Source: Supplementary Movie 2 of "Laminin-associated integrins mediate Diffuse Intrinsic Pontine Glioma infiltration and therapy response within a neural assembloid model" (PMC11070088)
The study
DIPG is a childhood brainstem tumour that spreads through the brain. The authors ask which matrix proteins and integrin receptors matter for adhesion, migration and therapy response of patient-derived DIPG cells, in 2D culture and in spheroids fused to human neural organoids.

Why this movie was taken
It is one of four comparing spheroids placed on tissue culture plastic coated with laminin, fibronectin, collagen-IV or collagen-I; this one is fibronectin (50 µg/mL). The spheroid is made of SU-DIPG-XIII-FL cells, a culture from a patient's frontal lobe metastasis, with no integrin knockdown or drug. Single panel, brightfield (greyscale), no fluorescent marker; inverted microscope, 20X objective, live-cell incubator. One frame every 20 min over 24 h (73 frames); no clock is printed. Scale bar 200 µm.

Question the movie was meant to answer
How do the spheroid and its cells behave on this coating over a day, in terms of adhesion, shape, position and cell migration?

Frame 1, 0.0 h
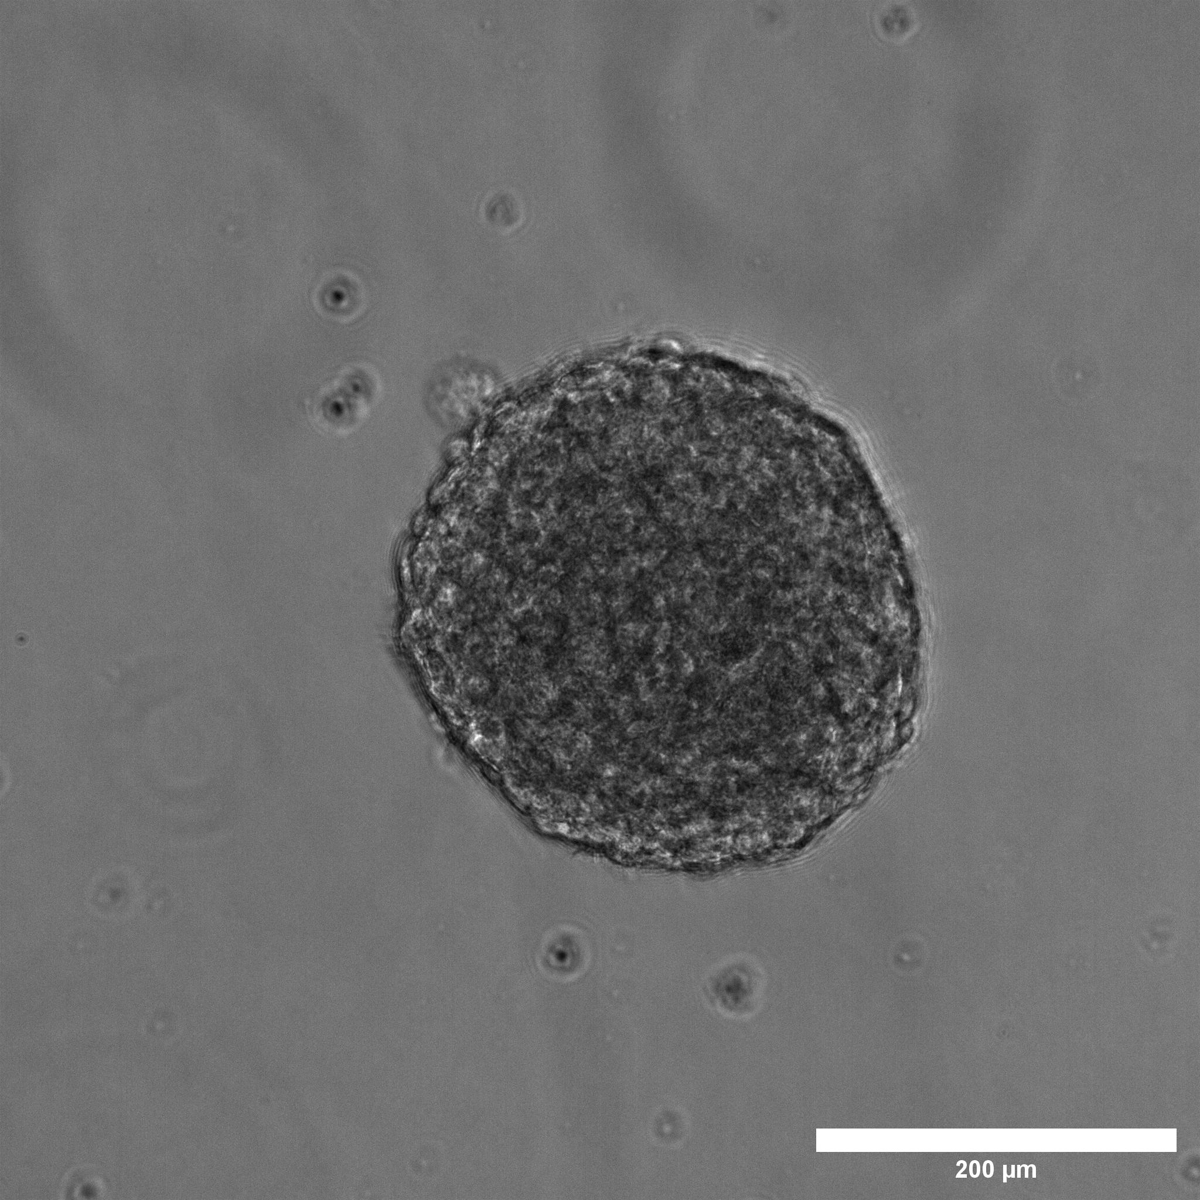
The DIPG cells here form a compact ball, held together by cell-cell adhesions and probably by matrix they secrete themselves. To leave it, cells at the base must grip the fibronectin coating. In other cell types, integrins such as α5β1 and αv-containing receptors bind fibronectin's RGD site, cluster, and couple through talin to actin. Protrusions can then gain traction, and actomyosin can pull on the substrate. The experiment probes the balance between this grip and the cohesion of the ball: strong grip should let the spheroid flatten and shed migrating cells, while weak grip should leave it round and free to shift or roll. This culture comes from a metastasis, so its cells descend from tumour that had already spread within the brain.

At the start, cohesion dominates. The spheroid is nearly circular, about 290 µm across, and so thick with cells that it transmits little light. Its surface cells make a tight, slightly scalloped rim, with no visible protrusions or cells crawling onto the coating. A small blurred clump, probably loosely attached cells or debris, sits against one shoulder out of the focal plane. The few scattered bodies nearby, likely single cells or dead remnants, are round and unspread. Firm adhesion is therefore not yet evident, although contacts hidden beneath the spheroid cannot be excluded.

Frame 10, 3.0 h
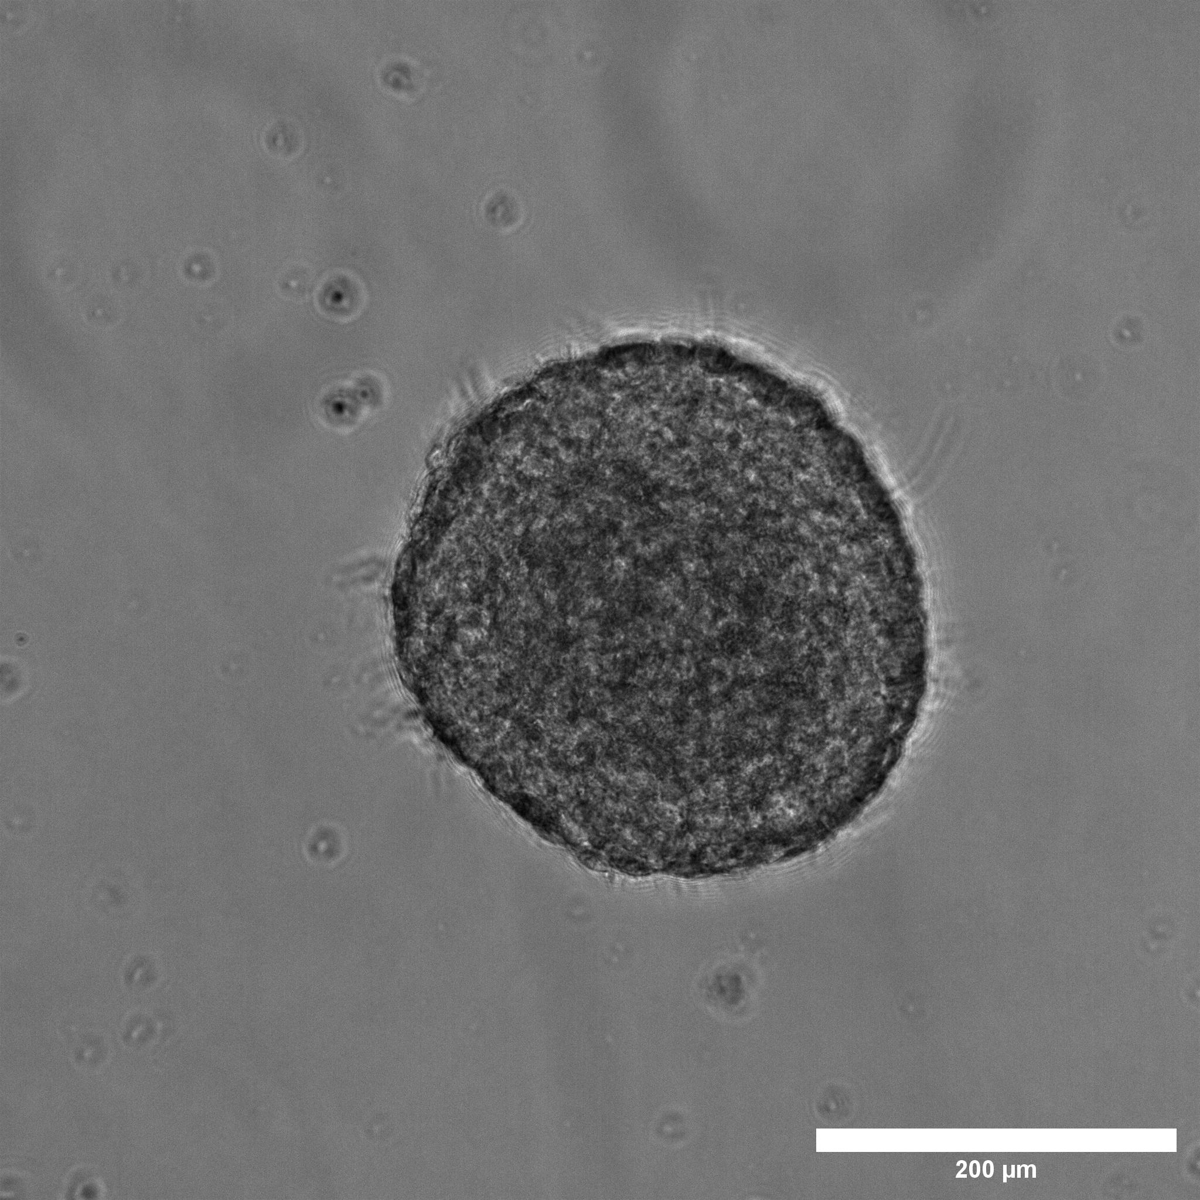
The spheroid appears to be starting to grip the fibronectin, although cohesion still holds its body together. The first faint, roughly radial streak stands outside the rim by 2.3 h, and by 3.0 h streaks extend from several sides, the longest reaching about 60 µm. They are probably thin, actin-driven protrusions from cells at the base, blurred because they lie on the coating below the focal plane. Their delay suggests that basal cells needed time to settle, engage integrins and build protrusions.

The ball has widened only slightly, to almost 300 µm, and has neither rolled nor shifted, which fits early anchorage but could also be simple resting. Its rim is smoother and darker, perhaps from surface cells compacting, though a focus change could contribute. The clump at the shoulder drew in against the rim and is no longer distinct; whether it was incorporated is unclear. One loose body drifted past the spheroid, evidently unattached. No cell has yet migrated out.

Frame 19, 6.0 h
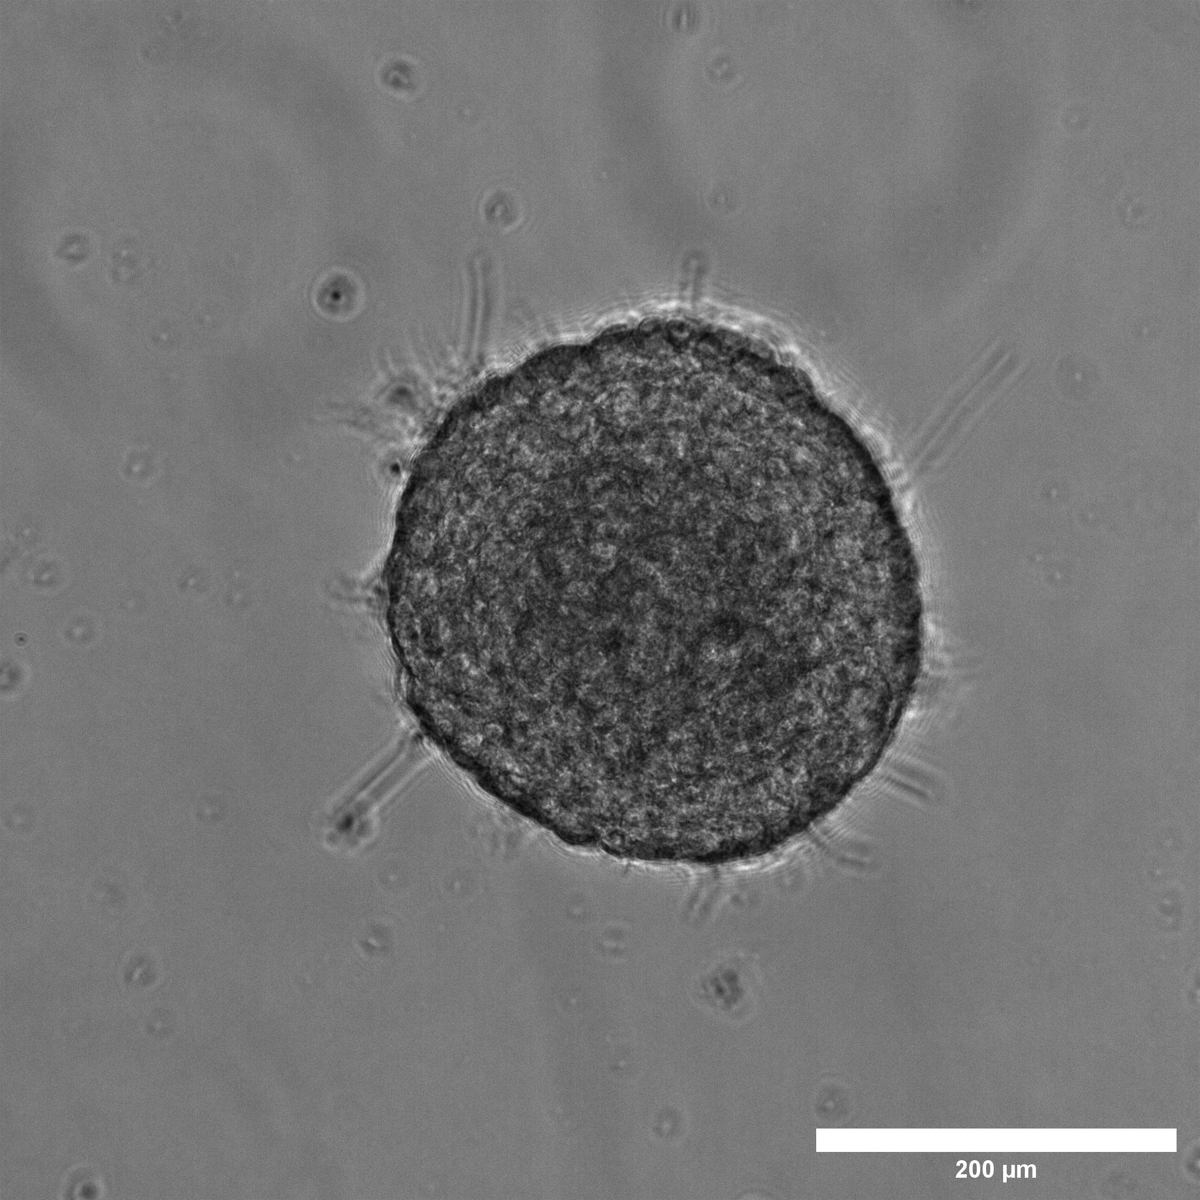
The DIPG cells are now gripping the fibronectin and exploring it with long, leading processes. This confirms that the earlier streaks were cell protrusions. One process persisted in place and grew from roughly 60 to 90 µm; others emerged around much of the rim. Such slow, straight growth probably needs integrin-anchored actin at the tip and microtubules along the shaft; other glioma cells use similar processes to invade.

A dense body entered the base of one process by about 3.7 h, with the process tip still ahead of it at 4.0–4.7 h. It then moved outward and lay at the tip, about 60 µm from the rim, by 6.0 h, still tethered. Starting at the rim and moving inside the process, it is probably a cell of the spheroid shifting its soma outward, rather than a loose cell caught by the tip.

A loose pair of bodies stayed still until about 4.7 h, then closed on the spheroid, while their neighbour did not move. Protrusions probably pulled them in, although self-migration is possible.

Cohesion still holds the main mass: it remains round and about 300 µm wide, without flattening. It moved about 10 µm, perhaps from uneven traction or slight rocking.

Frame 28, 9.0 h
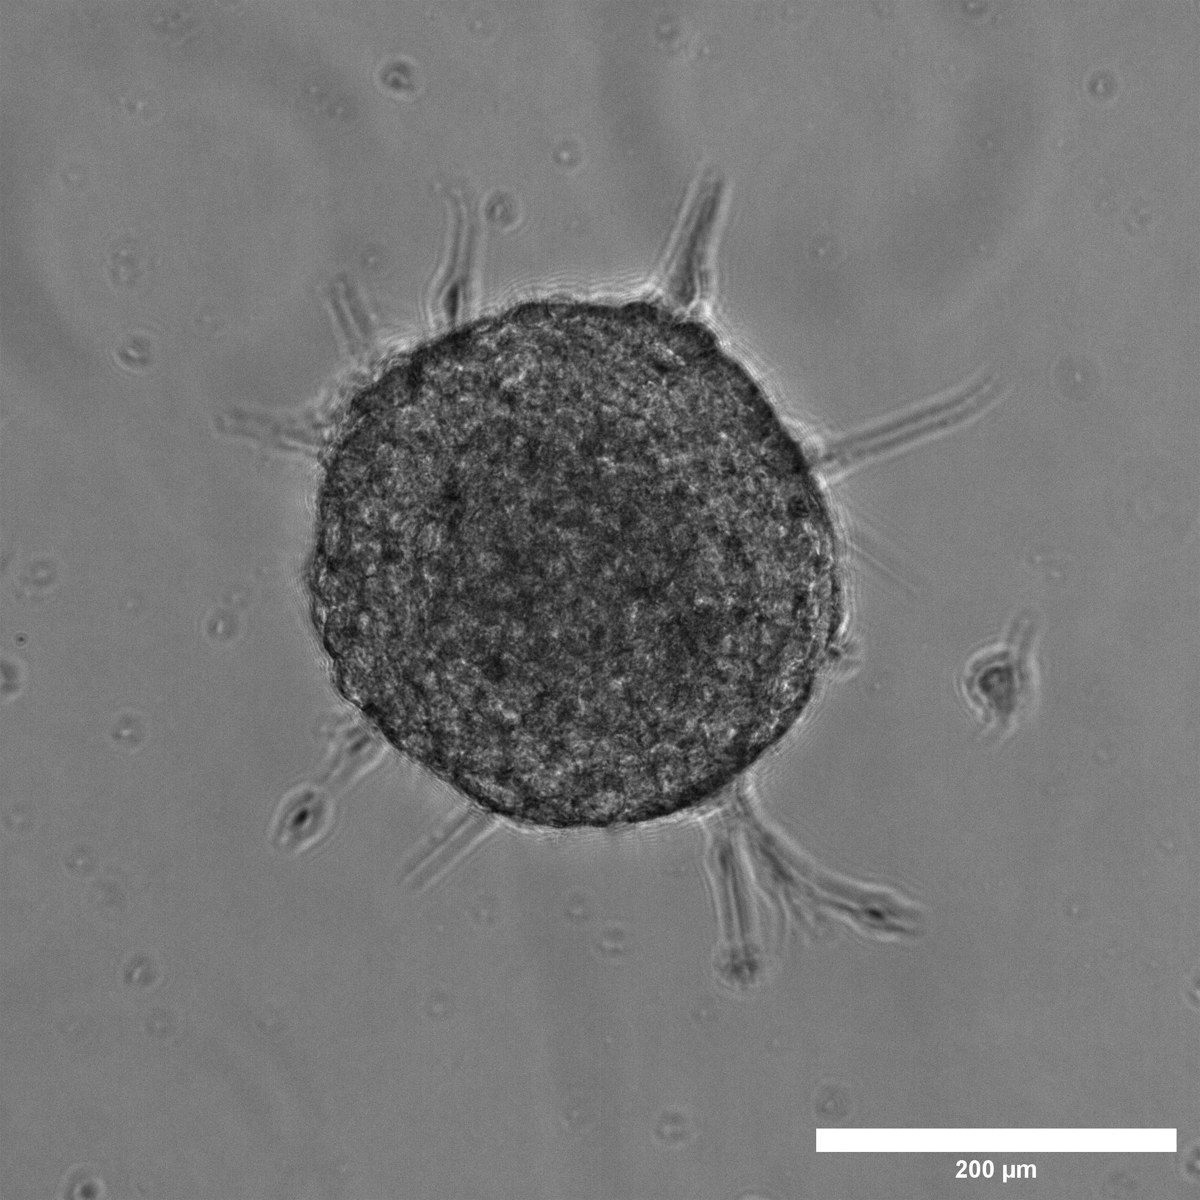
The DIPG cells are now pulling hard enough to move the whole spheroid, and at least one cell looks independent. The ball crept steadily about 48 µm (roughly 16 µm/h) past stationary debris, so this is real displacement, probably from unbalanced traction around its base. Its interior texture travelled with the outline, suggesting sliding more than rolling. One trailing process kept its tip nearly in place and lengthened to about 105 µm, as expected if that tip is anchored.

A body appeared beside the trailing rim by 6.7 h, moved outward on a thin tether that was last seen at 8.0 h, and by 8.3 h stood apart with its own processes. It probably emigrated, though a settling loose cell is possible.

The earlier tethered body was back near the base of its process by 8.0 h, and it or another body lay about 60 µm out again by 9.0 h, so somata shuttle both ways. Other processes thickened or contain bodies, probably cells entering them. A loose cell that had not moved since the start was brought to the rim beside protrusions around 8.0 h, and another process drew a stationary clump slightly inward, so tips can also capture bodies. Cohesion persists: the spheroid is angular near some attachments but not flattened.

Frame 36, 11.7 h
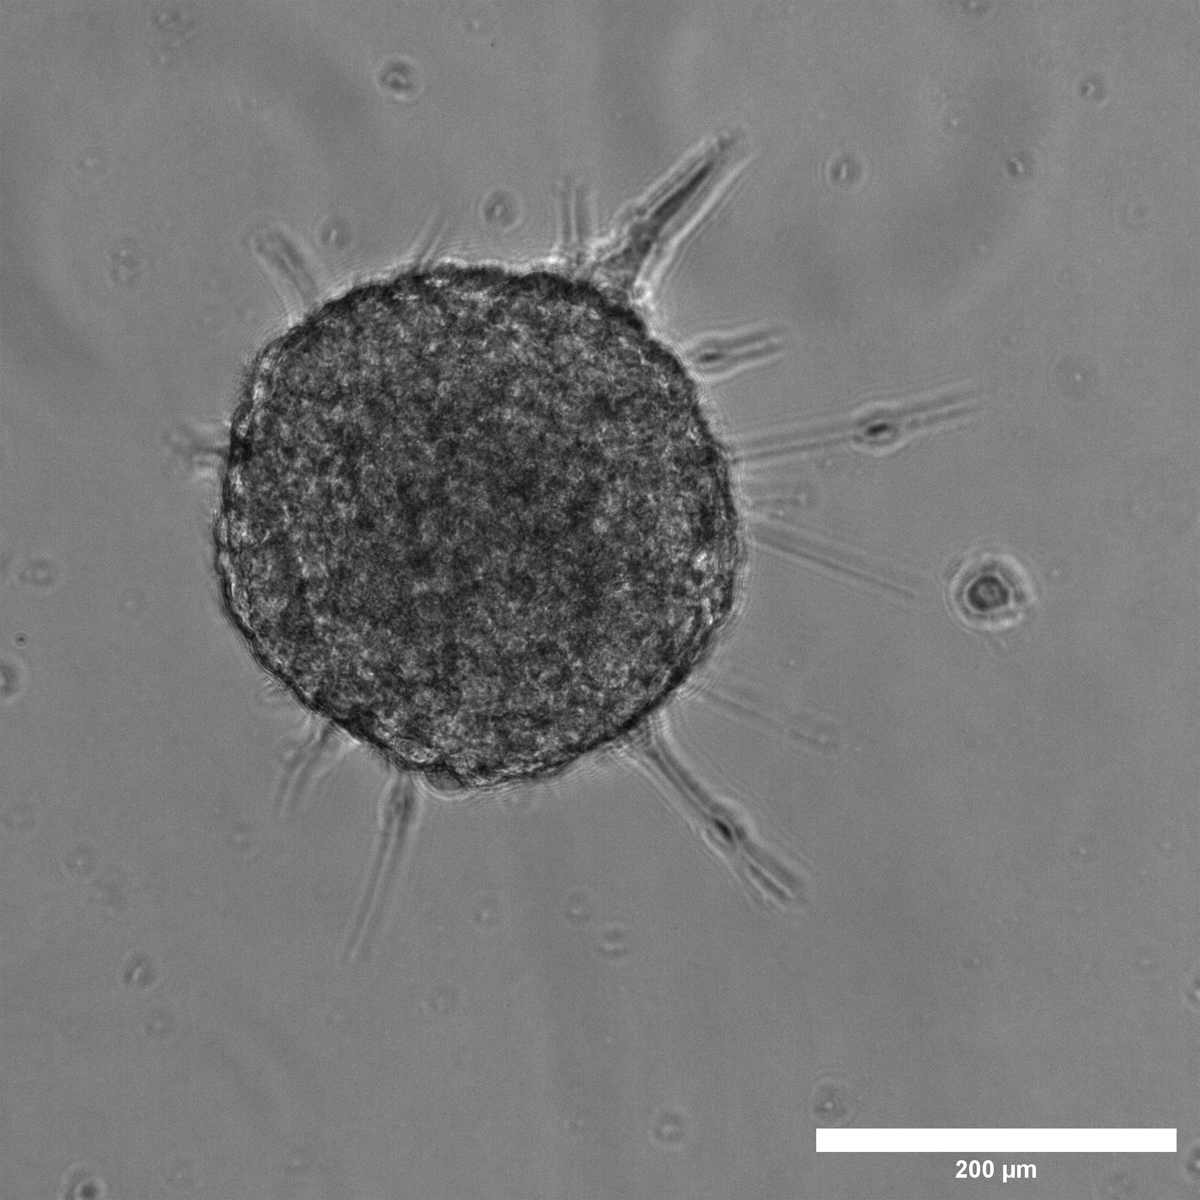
The DIPG spheroid keeps hauling itself across the fibronectin. It travelled about 58 µm in the same direction (roughly 20 µm/h), yet remained round and about 290 µm wide. On the leading flank a process shortened as the body closed on it, while on the trailing flank one tip stayed almost fixed as its shaft lengthened. Both fit anchored tips with unbalanced pulling, though sliding versus rolling remains unresolved.

Cells also use these processes as tracks. A body emerged on the trailing process by 10.0 h, lagged there, then moved outward after 10.7 h to about 80 µm from the rim: probably a cell translocating its nucleus and soma while still tethered.

Traffic runs both ways, so grip is reversible. A forked pair became one process as bodies drew inward, and another body at a tip withdrew and was lost from view by 10.0 h. The separate cell moved about 50 µm, confirming its independence, but lost its visible processes and rounded up, through weakened adhesion or possibly preparation for division.

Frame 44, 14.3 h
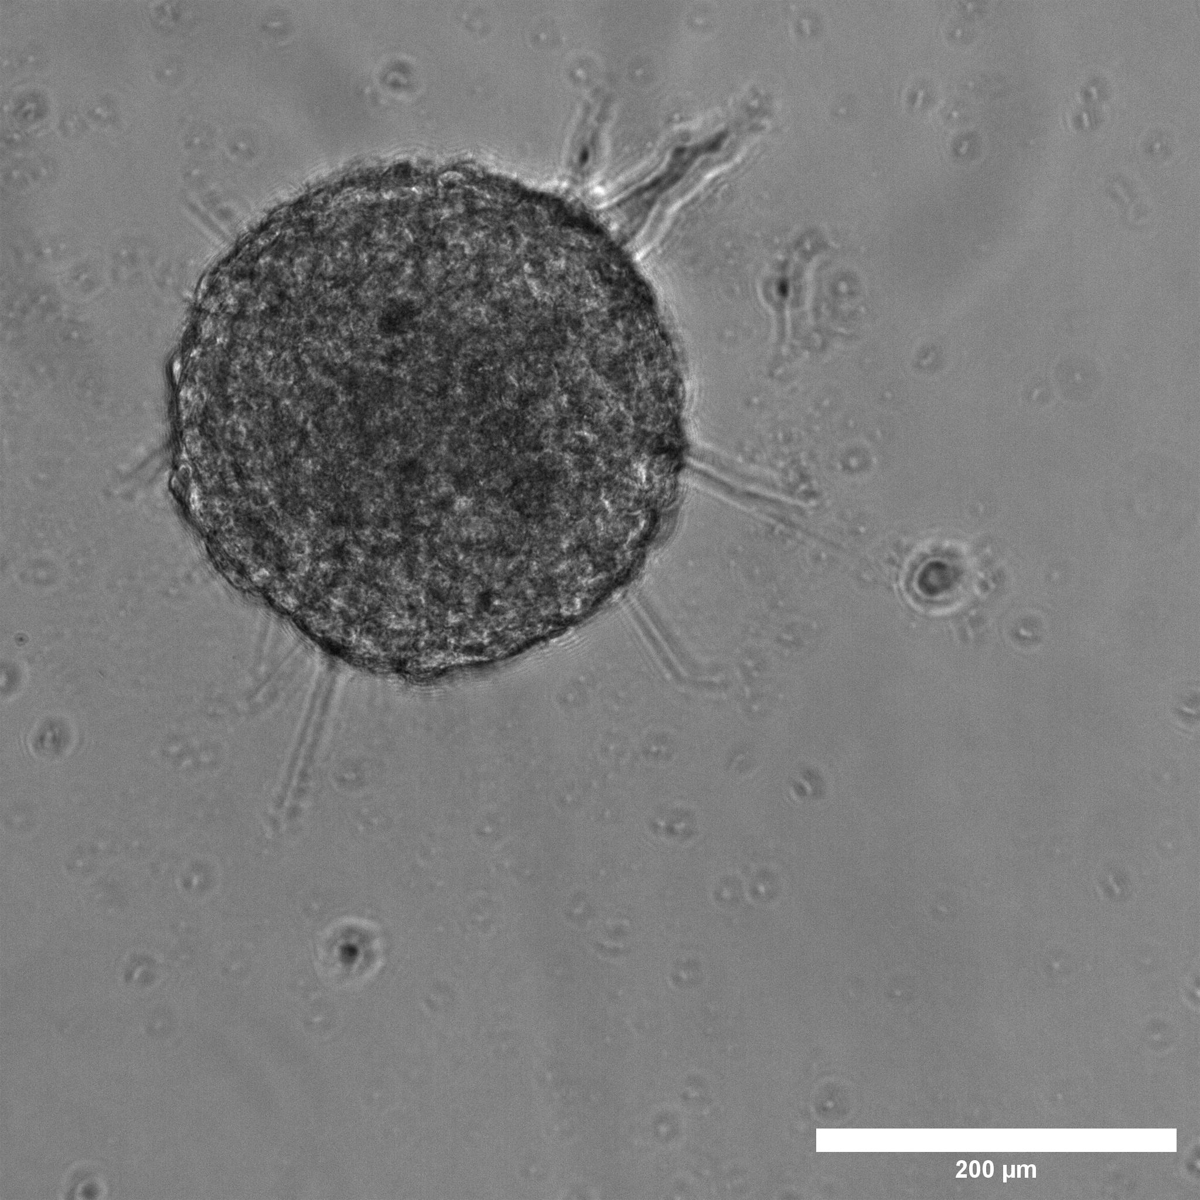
The DIPG cells now part from the spheroid in both directions: some break free, others return. A cell on the flank facing away from travel kept only a faint thread at 12.7 h and was separate by 13.0 h, its body drawn onto the spot where its process tip had been. This suggests that an anchored tip outlasted the link to the moving mass; the cell then rounded up. A second cell stood apart by 14.0 h and lay about 65 µm from the rim at 14.3 h, still elongated.

Three other tethered cells did not escape. One on the trailing side was drawn back to the rim by 13.7 h while its process tip still held far out; body and process were both gone by 14.0 h. The bodies on two other processes had also returned to the rim, by 12.7 h and 13.7 h, leaving their processes behind. Cohesion and retraction can evidently win.

The spheroid advanced another 63 µm (about 24 µm/h), still round, but its path turned by roughly 40°, as if the balance of pulls around the rim had changed. The earlier emigrant stayed round without dividing, which weakens the division reading. It also shifted about 30 µm toward the spheroid, and a thin process from the rim, its tip nearly fixed, now reaches its edge, so a separated cell can regain contact.

